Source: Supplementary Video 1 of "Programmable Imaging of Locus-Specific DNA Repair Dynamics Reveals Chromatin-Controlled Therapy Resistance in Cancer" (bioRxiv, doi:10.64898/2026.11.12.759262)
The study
The authors build a live-cell system that labels a chosen DNA locus, cuts it with the nuclease AsCas12a, and follows the double-strand break response at the same site in human U2OS osteosarcoma cells.

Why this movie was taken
It tests the heat-inducible cutting part of the system, before the authors' own locus label is added. The cells (U2OS-SJ-iCas12a) carry TetO repeats in chromosome region 1p36, marked by TetR-GFP (green), and an AsCas12a gene switched on by heat. A guide RNA directs AsCas12a to a site in the 1p36 region. 53BP1-HaloTag, a DNA damage response protein, is the repair readout (presumably the red channel; the colours are not stated for this movie). Cells were heated at 43°C for 20 min before imaging. The file is a single 30 × 30 pixel two-colour view with 19 frames; time-lapse images in the study are widefield, 100x, maximum projections of z-stacks. Frame interval and scale are not given, and no clock is printed.

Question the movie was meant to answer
After AsCas12a is induced, does the 53BP1 signal at the marked locus change over time, and how?

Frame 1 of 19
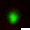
This locus on chromosome 1p36 has, at most, only the first trace of a repair response. TetR-GFP binds the TetO repeats and marks where this stretch of chromatin sits in the living nucleus, whether or not it is broken. The heat pulse switches on the AsCas12a gene, but the nuclease must still be transcribed, translated and loaded with guide RNA before it can cut nearby. From other work, a double-strand break activates ATM, which phosphorylates H2AX. MDC1, RNF8 and RNF168 then lead to ubiquitination of H2A, and 53BP1 binds that mark together with methylated H4, building up over the flanking chromatin and restraining end resection [PMC7666136]. A 53BP1 focus therefore reports this chromatin response, not the cut itself.

Here the TetO array forms one bright, slightly elongated TetR-GFP focus. The presumed 53BP1-HaloTag signal is mostly faint and spread through the nucleoplasm, but a very weak haze sits beside the array, just above the background. It could be 53BP1 starting to gather at a fresh cut, or an out-of-focus or pre-existing patch. The array's elongation could reflect a stretched array or closely paired sister chromatids, which cannot be separated at this resolution. The test is whether 53BP1 now gathers beside this array, and whether it later leaves.

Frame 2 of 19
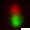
The chromatin next to the TetO array has now probably sensed a double-strand break and begun its repair response. 53BP1-HaloTag, only a barely visible haze beside the array one frame ago, has gathered into a distinct focus about ten times brighter and nearly as wide as the array. Because 53BP1 dimers already exist in the nucleoplasm in other work [PMC7666136], the focus most likely reflects their recruitment to newly modified histones rather than new synthesis. After laser damage, 53BP1 builds up within minutes, following a short lag [PMC3509127]; without a frame interval, the rate here is unknown.

53BP1 abuts the TetR-GFP focus and meets it only at the edge. This would fit a guide target some distance along 1p36 from the repeats, with 53BP1 covering chromatin around the cut and leaving the array largely outside that domain. A spontaneous or heat-related break in neighbouring chromatin could look the same, so continued pairing over time would strengthen the link.

The array has shifted by roughly half its own width, but local chromatin motion cannot be separated from movement of the whole nucleus. It also spreads into a longer, dimmer patch without losing TetR-GFP overall, so the repeats have probably stretched or turned, not been lost.

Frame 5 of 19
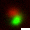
The break response is being held at this locus: 53BP1-HaloTag stays next to the TetO array in every frame of the interval, so its appearance was not a passing encounter. This continued pairing favours damage on the same stretch of 1p36, though it does not exclude a break in a close neighbour. The amount of 53BP1 is not steady. The focus loses about a third of its total signal over the first two frames, then recovers almost all of it by the end, although spread over a wider, hazier area. 53BP1 may have partly left and been recruited again, or the domain may have shifted in depth. In other work, half of the 53BP1 in a focus exchanges in roughly 15–20 seconds [PMC12461648], so a focus can persist while its molecules turn over.

The array changes too. TetR-GFP gathers from a broad, uneven patch into a compact, brighter core, and a side lobe comes and goes on the way. The chromatin may be folding more tightly, or sister arrays or one flexible array may be turning in projection. 53BP1 also swings around the array and ends closer to it, consistent with flexible chromatin linking the two, though rotation would also shorten their projected distance.

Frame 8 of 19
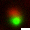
The break-response domain persists beside the TetO array, so the flanking chromatin probably still carries the histone marks that hold 53BP1. The 53BP1-HaloTag focus dims, partly recovers and ends as a broader, hazier cap over the near side of the array, with only edge overlap. Its brightness changes are no larger than frame-to-frame flicker, so they show neither growth nor release. The broader outline could be a flexible domain reshaping or turning in projection.

Persistence need not mean one unrepaired break. AsCas12a cuts far from its PAM and seed, so in other work it can recut faithfully repaired sites and some carrying small indels. Continued cutting could renew the signal here, but this movie cannot separate that from slow repair.

The TetR-GFP array broadens, extends a short tail, then rounds up. This weakens my earlier suggestion of tighter folding: the compact core was probably one passing conformation or orientation of a mobile array.

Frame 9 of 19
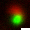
The break-response domain is gaining 53BP1 beside the TetO array. The 53BP1-HaloTag cap is only slightly brighter at its peak, but it widens along the near flank of the array, and its total signal rises by about a third. It now exceeds the level at which the focus first formed. That fits histone marks spreading along flanking chromatin and creating more binding sites; in other work 53BP1 can cover megabase-sized domains around a break [PMC6202423]. A turn that presents the domain's broader side could widen it too, so one frame does not settle this. There is no sign of release.

The cap and the TetR-GFP focus shift in roughly the same direction and keep nearly the same spacing, as expected if both sit on the same stretch of 1p36. Shared motion is weaker evidence for linkage than it looks, because drift or rotation of the whole nucleus would carry any two neighbouring loci together, and there is no other nuclear landmark in view to subtract it.

The array goes from round to slightly oval, within the range of shapes it has already passed through. That fits continued flexing or turning of a mobile array, not a new response to damage.

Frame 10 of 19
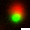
The chromatin beside the TetO array now holds much more 53BP1. The hazy 53BP1-HaloTag cap becomes a bright focus with a dense core: its peak rises by about half, its total signal by about three quarters and its area by about 40%, while the surrounding nucleoplasm stays dim. This continues the widening of the previous step. The domain is therefore probably recruiting 53BP1, perhaps because RNF168 is spreading the ubiquitin mark or AsCas12a has recut a repaired site. Compaction alone would brighten the core without enlarging the focus, so it is a poorer explanation. A shift in focus remains possible, and one frame cannot show that the gain will last.

53BP1 still meets the array mainly at its edge, where the stronger signal now overlaps more visibly. The bright 53BP1 core and the array shift sideways in opposite directions, so my description of them moving together was too rigid. Flexible chromatin, rotation or 53BP1 redistribution within its domain could all explain this. The array becomes rounder, again within its earlier range.

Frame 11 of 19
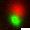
The domain beside the TetO array keeps most of the 53BP1 it had gained. The 53BP1-HaloTag focus is slightly dimmer and its halo wider, but the dense core remains well above its earlier hazy level. A second bright frame makes one-frame flicker less likely, though a lasting change in focus or compaction could still look like recruitment. The histone marks that hold 53BP1 are probably still in place, and there is no sign of release.

The array and this domain now separate. TetR-GFP shifts away while the 53BP1 core stays almost still, so their overlap thins to a faint edge. Simple drift of the nucleus would have moved both, so flexible intervening chromatin or a turn that lengthens their projected distance is more likely. The array also becomes oval, but its long axis runs obliquely to the line joining it to 53BP1, which gives little support to it being pulled toward the break. This spacing does not show separated DNA ends, because neither marker labels them.

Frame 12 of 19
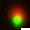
The 53BP1 domain folds back over the TetO array, reversing the previous step's separation, while keeping nearly all the 53BP1 it had gained. The 53BP1-HaloTag core is slightly less dense, but the total signal falls only about 4% and stays roughly twice its level before the rise. Much of it now lies across the near half of the TetR-GFP focus, so the exposed part of the domain looks weaker than the whole. A third high frame makes the gain look like sustained recruitment, not a flicker or a brief gain in focus. Damage marks are probably still abundant.

Signal on the array is not simply TetR-GFP leaking into the 53BP1 channel: the equally bright array carried almost none one frame earlier, when the two were apart.

The array rounds up and moves sideways while the 53BP1 domain shifts toward it, so the two approach by relative motion, not shared drift. Flexible chromatin between them could swing back this way, or the pair could turn so that they overlap in projection. The overlap alone does not show that 53BP1 has spread onto the repeats.

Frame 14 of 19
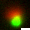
The repair domain keeps its high load of 53BP1 while its position relative to the TetO array changes. The 53BP1-HaloTag core briefly sharpens against the array and then spreads again, but the total signal rises and falls by only about a tenth. The changes in the core are therefore mostly redistribution, turning or reshaping within a stable pool. Five frames of strong signal in a row support one sustained phase of 53BP1 retention at damaged chromatin, through an unrepaired break or repeated cutting, with no sign of release.

In the last step, 53BP1 swings from one flank of the array toward the other while the array moves little, so simple drift cannot explain it. Flexible chromatin or rotation of the pair could. In other work, loose 53BP1 foci also change shape continually [PMC12461648].

The array, rounded at first, now tapers toward 53BP1, with the two signals overlapping at its tip. A few repeats may extend toward the damaged domain, but one frame cannot distinguish tension from ordinary flexing or from overlap in projection.

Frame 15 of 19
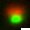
The repair domain keeps its 53BP1 while the TetO array pulls in the taper that had pointed toward it. TetR-GFP is now a compact oval lying across the line to 53BP1, and their overlap shrinks to a thin edge. A sustained pull toward the break should have kept the array stretched along that line, so the taper was more likely ordinary flexing or a passing view in projection.

The array and the 53BP1 domain also shift in roughly the same direction by a similar amount, so this step, unlike the last, could be largely nuclear drift or rotation.

53BP1-HaloTag stays hazy at about its previous brightness but looks uneven, with a stronger patch near the array and a fainter one to its side. In other work, 53BP1 foci contain several chromatin subdomains, and sister chromatids could also give two patches. Here the dip between them is barely above noise, so it does not show the focus splitting, and there is still no clear release.

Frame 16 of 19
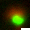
The repair domain has now lost 53BP1, the first clear fall since the signal rose. The 53BP1-HaloTag haze dims across its whole width: total signal drops by more than a quarter and the peak by about a third, with the stronger patch beside the TetO array fading most. The broad cap that remains is about as strong as just before the rise, so the domain is reduced, not gone. If this lasts, the chromatin may be losing the ubiquitin mark that holds 53BP1, as happens in other work when breaks are repaired. An early dip recovered, however, and loosening of the domain or a focus change could also dim it.

More of the remaining 53BP1 now overlaps the array, because the cap moves toward it. Overlap cannot explain the dimming, since the fall is seen in the 53BP1 signal counted over the array as well as beside it.

The TetR-GFP array broadens into an oblique shape with a shallow notch. Flexing, rotation or partly resolved sister arrays could produce this; it does not show that the repeats were cut. A separate faint 53BP1 haze appears beyond the far side of the array, at the edge of view, and cannot be assigned to this break.

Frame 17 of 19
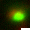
The repair domain loses a little more 53BP1, but most of its apparent shrinkage comes from the TetO array moving across it. The array shifts into the area of the 53BP1-HaloTag cap while the cap hardly moves, so nearly two thirds of the 53BP1 focus now overlaps TetR-GFP, against about a third one frame ago. Viewed alone, 53BP1 is still one elongated domain: part lies beside one flank of the array and an equally strong part lies over the array itself. Its peak is unchanged, while its total falls by about a seventh and its area by about a fifth.

The decline therefore continues more slowly, and the response has not ended. Some histone marks may be being removed as the break is repaired, but a substantial domain remains. The strong overlap may be two structures stacked in projection. Alternatively, the damaged domain may now include or fold around the repeats; in other work 53BP1 can either cover a broken array or sit at its periphery [PMC9340495].

The TetR-GFP array loses its notch and becomes more compact, which favours passing flexing or rotation over stable separation of sister arrays. The TetR-GFP haze around it also rises, so a modest focus change may contribute.

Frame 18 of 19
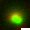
The repair domain holds its remaining 53BP1 through this step, so the loss has stopped for now without running to completion. The total 53BP1-HaloTag signal and its peak are essentially unchanged. The protein forms one oval band that starts beside one flank of the TetO array, crosses its nearer lobe and shows again in the notch at the other shoulder; what looks like a thin rim plus a separate patch is the same domain partly covered by TetR-GFP. Some histone marks therefore probably still hold 53BP1, through slow repair or renewed cutting.

The array and the 53BP1 domain shift together in the same direction by similar amounts and keep their overlap at about two thirds of the domain. Shared nuclear drift could do this, and so could two parts of one chromatin stretch moving together.

TetR-GFP stretches obliquely and a notch returns where the 53BP1 band crosses the shoulder. Its recurrence makes me less sure that the earlier notch was only flexing; sister arrays remain possible.

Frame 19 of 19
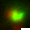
The repair response is still unresolved when the movie ends: a substantial 53BP1 domain remains on and beside the TetO array. 53BP1-HaloTag forms one broad, hazy oval covering the nearer lobe of the array and the flank next to it, with no net loss over the last two steps. Its total is a little over half of the maximum, and still at or above the level of the first frames after the focus formed. Some histone marks probably persist, through slow repair or recutting. Overall, 53BP1 appears early, roughly doubles, stays high, then falls back part of the way; complete repair is not shown.

The array bends into two joined lobes around a deeper notch. This makes sister arrays more plausible than in my earlier flexing reading, although one folded array fits too. The lobe nearer 53BP1 carries far more of its signal than the other lobe, which is also bright in TetR-GFP, so this is real overlap and not mainly bleed-through. Only that side may adjoin the damaged domain, or the two may simply be stacked in projection. The array and 53BP1 shift in different directions, so drift alone does not explain their new arrangement.

The faint 53BP1 haze at the edge of view is brighter than in the previous frames, possibly from another site; it cannot be assigned to this break.

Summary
Heat switches on AsCas12a, which a guide RNA directs to chromosome 1p36, while TetR-GFP on the TetO repeats marks the region whether or not it is cut. From other work, a double-strand break triggers histone phosphorylation and then ubiquitination, and 53BP1 binds this modified chromatin [PMC7666136]; it reports the response, not the break itself. No frame interval is given, so times are frame numbers.

In frame 1 there is only a barely visible 53BP1 haze beside the array. By frame 2, 53BP1-HaloTag has gathered there into a focus about ten times brighter, most likely from the existing nucleoplasmic pool. It dips by a third in frames 3–4, recovers by frame 5 and holds to frame 8. It grows in frame 9, jumps in frame 10 to about twice its frame 8 level and stays high through frame 15. In frames 16–17 it falls to a little over half its maximum, then holds to frame 19. From frame 17 most of the remaining domain overlaps the array, so it looks smaller than it is. Meanwhile the array flexes or turns, and ends as two joined lobes. Flanking chromatin probably still carries damage marks at the end, through slow repair or repeated cutting.

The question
Yes, 53BP1 at the marked locus changes: near background in frame 1, a focus from frame 2, a sustained high phase in frames 10–15, and a partial decline in frames 16–17 that stops short of clearing. The movie answers the question partly. Appearance, the high phase and the drop are clear, and the drop remains when 53BP1 lying over the array is counted. Whether it is repair is uncertain: focus or depth changes could contribute, and gradual bleaching fits an abrupt fall after a long plateau poorly. The published caption speaks of recruitment and resolution, but in this file resolution is incomplete. One locus, without a guide-free or heat-only control, cannot prove that AsCas12a caused the focus, and the missing frame interval leaves its kinetics unknown.

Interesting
First, 53BP1 sits mostly beside the array until frame 16 and largely overlaps it in frames 17–19. The repeats may lie outside the modified domain at first, or the break may be in a neighbouring locus; the late overlap may be true inclusion or stacking in projection. In other work 53BP1 can cover a broken array or sit at its periphery [PMC9340495], and in the companion movie of another locus it also lies often at the label's edge. The change in position is clear; its cause is uncertain. Guides at different distances from the repeats, with a label at the cut site and 3D imaging, would test this.

Second, the array and 53BP1 domain sometimes move relative to each other (frames 11–12, 14 and 17). Flexible chromatin could allow this, though rotation also fits. Confidence that damage alters mobility is low. Tracking both in 3D with a second nuclear landmark, with and without cutting, would separate these.

Third, the array notches in frames 16 and 18 and is two-lobed in frame 19, with 53BP1 mainly over one lobe. Bleed-through is an unlikely main cause, because the bright array carried almost no 53BP1 signal when the two were apart in frame 11. Sister arrays, perhaps only one near damage, or one folded array could explain it. Confidence is low. A cell-cycle reporter and super-resolution imaging would help.

